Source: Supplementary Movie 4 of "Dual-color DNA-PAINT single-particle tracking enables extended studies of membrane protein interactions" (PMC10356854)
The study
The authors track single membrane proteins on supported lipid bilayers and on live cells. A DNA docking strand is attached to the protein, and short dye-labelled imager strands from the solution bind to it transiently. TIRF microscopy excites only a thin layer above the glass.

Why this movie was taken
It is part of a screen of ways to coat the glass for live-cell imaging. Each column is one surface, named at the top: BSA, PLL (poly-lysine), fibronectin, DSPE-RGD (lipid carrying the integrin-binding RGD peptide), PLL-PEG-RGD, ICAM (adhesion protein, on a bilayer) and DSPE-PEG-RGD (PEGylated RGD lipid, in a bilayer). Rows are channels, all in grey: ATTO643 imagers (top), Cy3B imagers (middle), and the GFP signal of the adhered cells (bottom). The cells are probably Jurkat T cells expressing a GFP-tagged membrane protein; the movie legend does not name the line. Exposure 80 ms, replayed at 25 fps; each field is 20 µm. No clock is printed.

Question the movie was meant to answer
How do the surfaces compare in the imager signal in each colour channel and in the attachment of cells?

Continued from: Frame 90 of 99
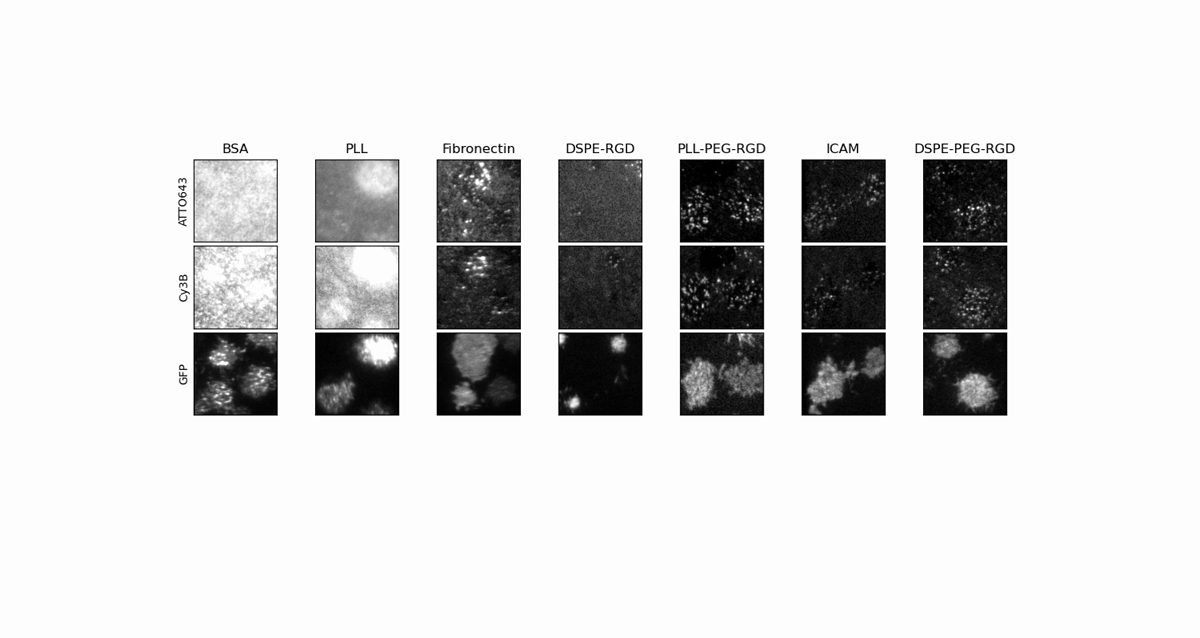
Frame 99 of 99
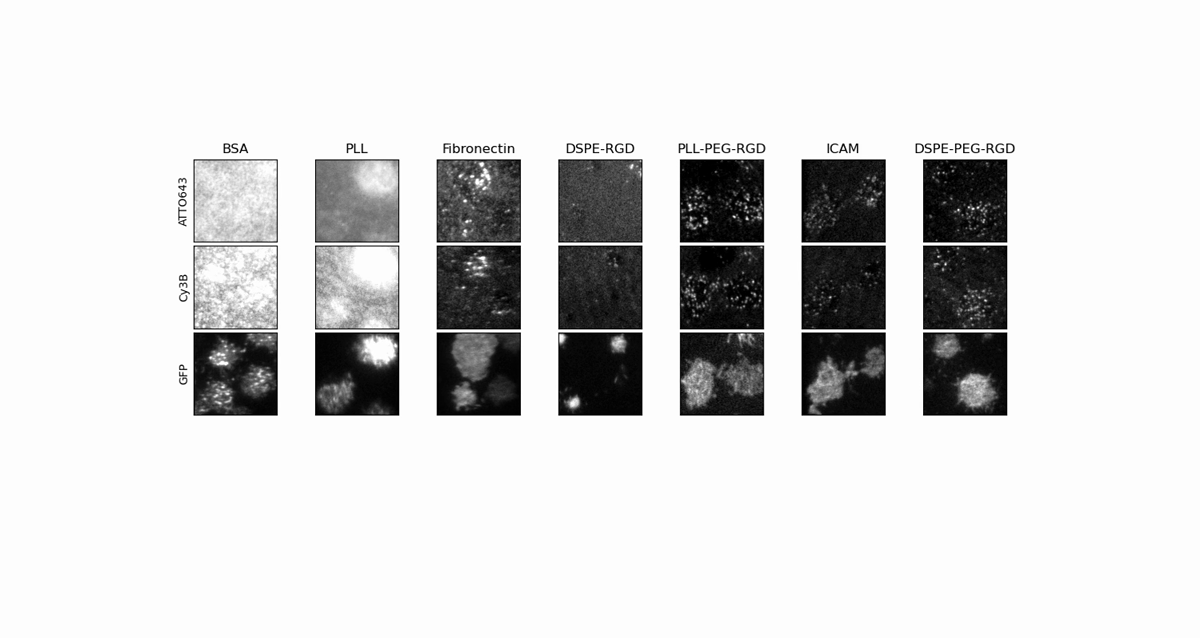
The cells end the movie, at nearly 8 s, with the same anchored contacts and only slight changes at the edges. The ICAM bridge stays connected, and the strand below it is still in the TIRF layer, though fainter in the last exposures. The larger ICAM cell's tip ends about 0.5 µm beyond its starting line, advanced over roughly 5 s, close to 0.1 µm/s and comparable with filopodial growth in other cells (PMC6689027). The fingers on PLL-PEG-RGD keep their arrangement.

Most imager spots form new patterns beneath the ICAM and both PEG-RGD cells, still confined to the footprints; their number is unchanged on PEG-RGD and perhaps a tenth to a fifth lower on ICAM. Those coatings therefore best combine broad contact with low background. PEG probably keeps imagers off the two RGD surfaces and the bilayer does so for ICAM, whose labelling stays dimmer in Cy3B. They are not free of immobile signal: the ATTO643 row on DSPE-PEG-RGD lasted the whole movie, and a few fixed ATTO643 spots lie under PLL-PEG-RGD cells. On fibronectin, cells spread well, but fixed clusters dominate and would distort diffusion measurements. BSA and PLL remain flooded, and DSPE-RGD offers too little contact.

This rests on one field per coating. Without linked tracks, the reshuffling cannot separate diffusion from imager exchange, and the receptors holding the cells were not imaged.

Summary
Cells, probably Jurkat T cells, carry membrane proteins with a DNA docking strand. A freely diffusing imager blurs, but one paired with the strand is held long enough to appear as a spot, and exchange can renew the label. The coating must hold the membrane within the TIRF layer without capturing imagers.

Over nearly 8 s the main contacts neither spread nor let go. Beneath the ICAM and both PEG-RGD cells, most spots shifted within fractions of a second and formed largely new patterns by about 2 s, faster in Cy3B than in ATTO643, staying within the footprints at similar density. Diffusion and imager exchange probably both contribute. A minority did not move: a row of bright ATTO643 spots at one DSPE-PEG-RGD cell's edge lasted throughout. On fibronectin, the main clusters stayed fixed and lay within the cells. BSA and PLL were flooded from the first frame; DSPE-RGD stayed sparse.

Edge changes were slight. The larger ICAM cell's tip advanced about 0.5 µm between about 2 s and the end. A strand below the ICAM bridge, faint from the start, became clear along its length at about 5.4 s and remained. The fingers on PLL-PEG-RGD kept their arrangement.

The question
The movie answers it partly: the ranking is clear by eye, from frame 1 through frame 99. BSA and PLL hold cells but flood both channels. Fibronectin supports broad contacts with fixed clusters (frames 1, 38, 99). DSPE-RGD has few spots, over an even ATTO643 haze, but only small contacts. Both PEG-RGD coatings and ICAM combine broad contact with spots concentrated under cells and mostly changing between frames 13, 38, 77 and 99; ICAM is dimmer, especially in Cy3B.

There is one field per coating, display scaling may differ, and no control without docking strands or linked tracks is shown. Attachment strength, cell numbers, binding specificity and diffusion therefore remain unmeasured.

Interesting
On DSPE-PEG-RGD, several ATTO643 spots at the larger cell's edge stayed in place for every frame, without a matching Cy3B row. They may be immobile proteins, repeated binding at fixed sites, or imagers stuck between cell and coating. Confidence in their persistence is high, in their cause low; imager washout and a control without docking strands would test this.

On ICAM, the strand's outer end was visible from frame 1, and its middle brightened within about half a second before frame 69. It probably settled toward the glass, since growth would be too slow and the far end was already there. Confidence is moderate; faster volumetric imaging with an actin marker would test this.

On PLL, the strongest imager glow in both channels coincides with the brightest GFP cell. A damaged membrane may let imagers in, or polycation may draw DNA onto the cell; bleed-through is possible. Confidence is low; a viability dye, and imaging the cells before adding imagers, would separate these.

On BSA, GFP patches kept their places for nearly 8 s. They may be ruffles or microvillus tips touching the glass, although fixed protein clusters would look similar. Confidence in their stability is high, in their identity low; a uniform membrane dye and multi-angle TIRF would distinguish topography from clustering.

